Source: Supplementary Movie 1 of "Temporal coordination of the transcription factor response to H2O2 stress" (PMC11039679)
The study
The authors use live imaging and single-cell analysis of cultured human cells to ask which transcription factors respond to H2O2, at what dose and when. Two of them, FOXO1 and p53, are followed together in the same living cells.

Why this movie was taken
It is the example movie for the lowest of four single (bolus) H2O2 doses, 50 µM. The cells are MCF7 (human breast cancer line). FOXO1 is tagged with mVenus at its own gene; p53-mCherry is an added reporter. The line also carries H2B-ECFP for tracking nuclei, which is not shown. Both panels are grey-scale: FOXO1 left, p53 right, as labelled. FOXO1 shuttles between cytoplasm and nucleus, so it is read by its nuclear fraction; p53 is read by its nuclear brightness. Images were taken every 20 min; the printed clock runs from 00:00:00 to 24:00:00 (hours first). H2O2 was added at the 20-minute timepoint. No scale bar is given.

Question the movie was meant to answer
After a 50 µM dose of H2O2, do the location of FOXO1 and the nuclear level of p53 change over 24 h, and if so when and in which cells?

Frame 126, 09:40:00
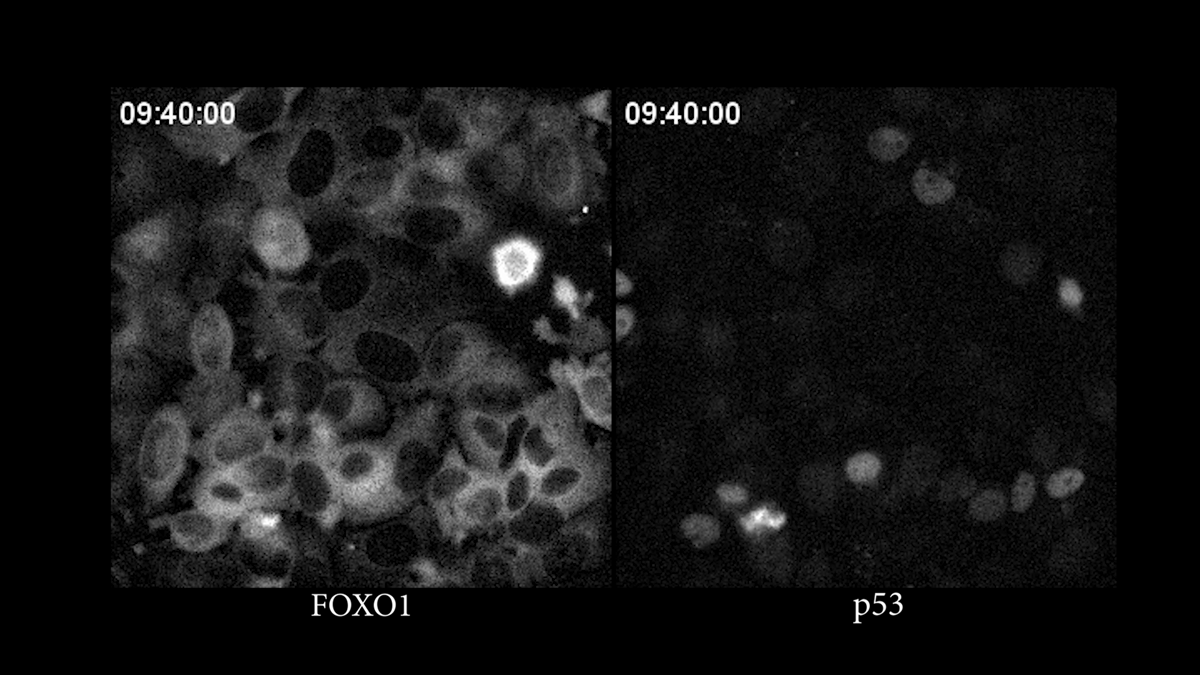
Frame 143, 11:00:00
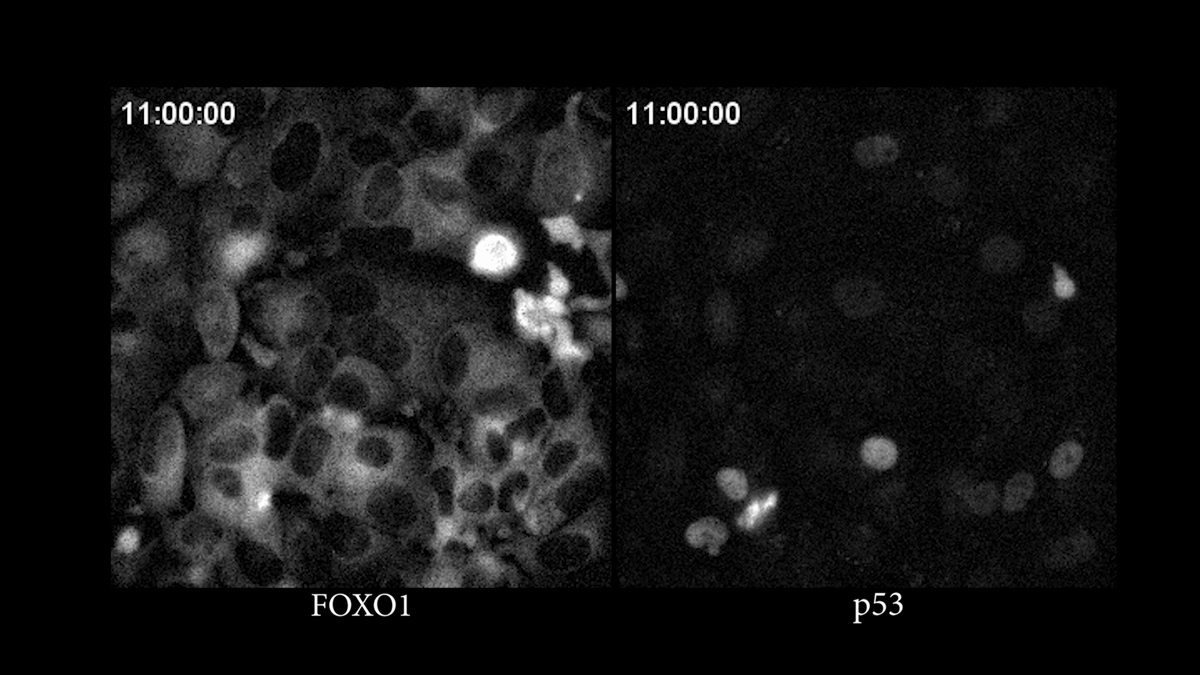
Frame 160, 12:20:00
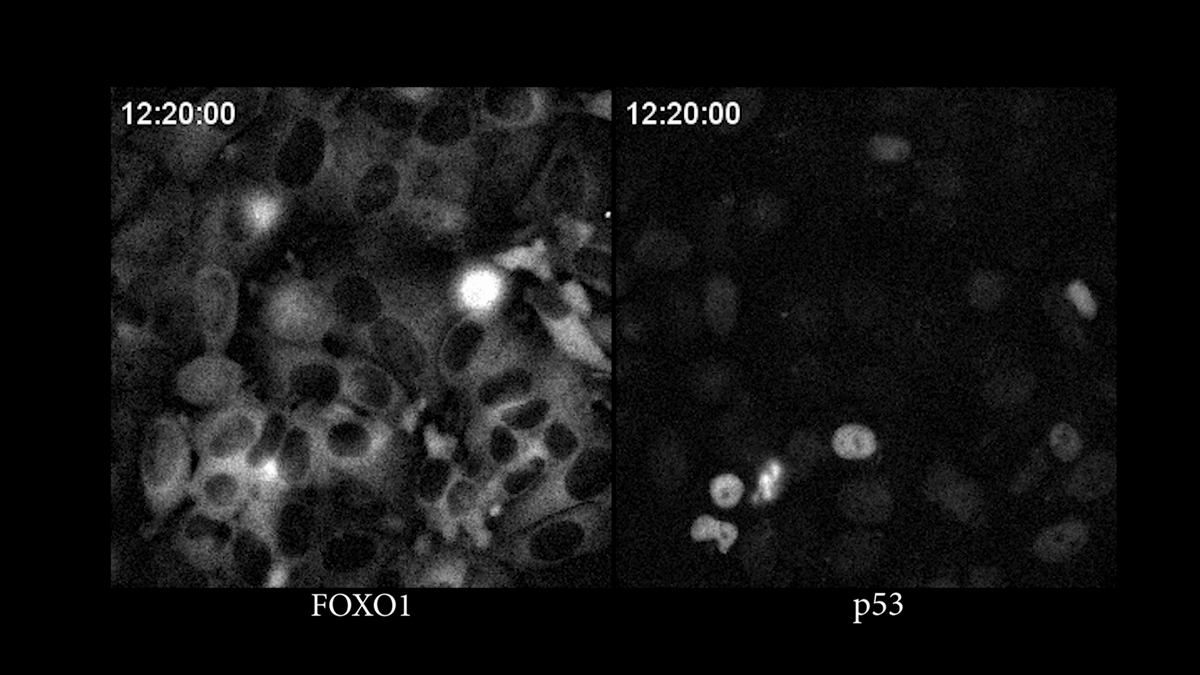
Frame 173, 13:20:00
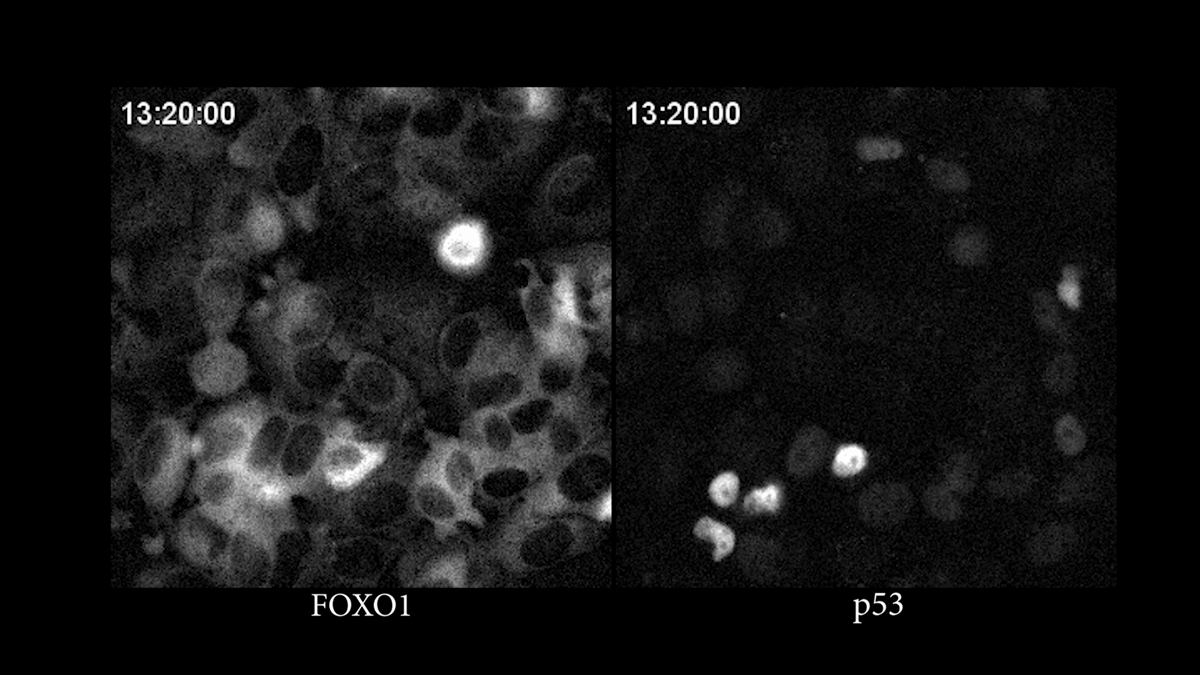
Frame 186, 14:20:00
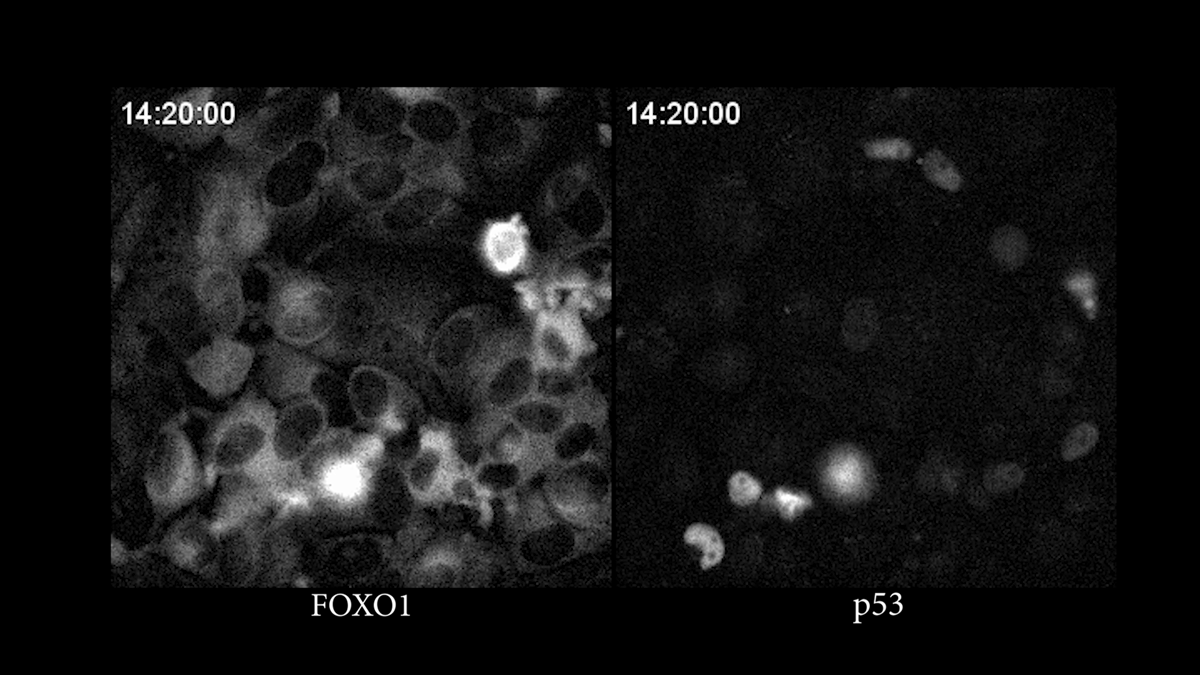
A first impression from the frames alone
In both presumed sister pairs, the deformed nucleus keeps p53 longer than its rounder sister. Seen: the two top nuclei are both rounded and p53-positive at 09:20:00–09:40:00. One then falls almost to background by 11:00:00 and returns in pulses. The other narrows from about 11:40:00 into a rod that lasts to the end, and it never fully loses p53. At lower left, the round nucleus fades first around 15:40:00, while the notched one holds p53 longer and reaches its low later. The notes treat these pairs separately and do not mention the rod shape. Established: p53 pulses can differ between sisters, and abnormal nuclear shape often accompanies missegregation or lamina damage. Inference: a misshapen nucleus may carry a longer-lasting damage or mitotic-stress signal that keeps MDM2 from resetting p53. Compaction could equally raise the concentration of unchanged p53, and there are only two pairs.

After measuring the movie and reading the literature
Sister cells' p53 differs; shape link unproven
In two of two cell pairs followed from division, the odder-shaped sister did keep p53 longer, but in one pair p53 split before the shape did and in the other the delay was under an hour, so two pairs cannot show that shape matters, and the cause was not tested.

The tests this idea needs cannot be run here: no H2B channel, no damage, lamina or MDM2 marker, no untreated cells and only two traceable pairs. What follows is description.

Both pairs can be followed by eye back to a dividing mother. In 2 of 2, the odder-shaped sister loses p53 more slowly in the first fall.

In the top pair this is real beyond compaction. The sisters start alike at 9:20; the round one then drops to about 20 while the other stays near 40, and integrated p53 is higher in the rod in all three troughs of its sister (37k v 21k, 39k v 26k, 38-41k v 26-29k). But p53 splits at 10:20-10:40, when both nuclei have aspect ratios of 1.3-1.5. The rod is clear only from 11:40-12:00. Visible shape therefore follows p53, although hidden damage could precede both. The rod's brighter look at 14-15 h and 21 h is compaction, and its sister exceeds it at 18:20-19:20.

In the lower-left pair the notch does come before the peak, yet the delay is 47-55 min in one fall, the next rise is nearly shared, and the round nucleus is brighter at the end.

Evidence beyond the pairs leans against shape. At lower right two adjacent nuclei, not traced to a division, separate by 5:00 (36 v 69), and the less elongated one keeps p53. Across 37 pulses in movies 1-3, aspect ratio predicts neither trough depth nor decay. This null is weak: the tracker missed the top pair, and movie 1 alone (n=7) leaned the predicted way in solidity, while movie 2 leaned the other.

The best reading is variation between daughters in p53 pulse depth and timing, not shown to depend on shape (about 60%). The raised floor in the rod is the part that simple phase drift leaves unexplained.

The paper reports p53 oscillation at 50 µM and plots a few persistently high cells, and its authors describe the pulses of this movie in peer review. I found nothing there on sisters or shape (a check read in full; peer review only searched). Variation in p53 pulses in MCF7 is known, as are p53-linked arrest with misshapen nuclei and p53 rise after long mitosis. The last may explain strong p53 in both lower-left daughters, an inference from one mother.

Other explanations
1. Damage or missegregation carried from division makes the nucleus misshapen and keeps p53 up (first reader): about 12%. For: notch visible by about 10:00, before the peak; mother rounded over 6 h; rod higher in 3 of 3 troughs; hidden damage could come before the visible shape. Against: timing in the top pair, untraced third pair, pooled null. Damage and MDM2 not imaged.

2. Compaction of unchanged p53 as the whole story: about 5%. Explains the 14-15 h and 21 h mean excess; fails for integrated troughs (37k v 21k, 39k v 26k, 38-41k v 26-29k).

3. p53 state, crowding or an edge-on view leads to the rod shape, not the reverse: about 13%. For: shape follows p53. Against: nothing decisive; not testable without z-stack or H2B.

4. Measurement: segmentation on p53 itself, focus, neighbour light: about 10% that it creates much of the lower-left lag or late rod signal. The first top trough and lower-left lag are also visible by eye.

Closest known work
Nearest opened: PMC3906995 (passages). Same: MCF7 p53 reporter cells, widely different pulse numbers, poorly correlated with initial breaks. Differs: radiation or NCS, no sisters or shape in passages read. What is left as new: two H2O2-treated sister pairs, described only.

PMC8035210 (opened, passages): nearest to the mechanism. Misshapen nuclei after mitotic errors in RPE1 can carry 53BP1 foci, and their G1 arrest is eased by p53 knockdown. Differs: drug-induced errors, no p53 pulses between sisters in passages read.

PMC12316910 (opened, passages): long mitosis depletes MDM2 and stabilises p53 in daughters; may fit strong p53 in BOTH lower-left daughters, but does not explain a difference between them. PMC4946878: abstract only.

PMC2553322 (opened, passages): modelled cells in step for the first p53 peak only. PMC11965341: abstract, and a word search for sister/daughter found none.

PMC1681500: could not be opened; from memory it treats p53 oscillation variability, a lead only.

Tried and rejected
Corrected from my first version: (a) 'rod forms hours after the p53 split' was too strong, it is 1-1.5 h; (b) 'integrated p53 reverses by 19-20 h' was selective, it reverses only at the round sister's peak and the rod is higher again in the third trough; (c) lower-right nuclei are an adjacent pair, not traced sisters; (d) the SI keyword 'no match' was unreliable.

Also: first automatic run gave no output; automatic track of the lower-left round nucleus jumped to a bright neighbour and was redone with guide positions; notched nucleus at 22:00-22:20 flagged as a jump; truncated late rod values of checks replaced by; movie 3 bright rounded pair set aside as unusable. Saturation and background drift do not explain the differences.

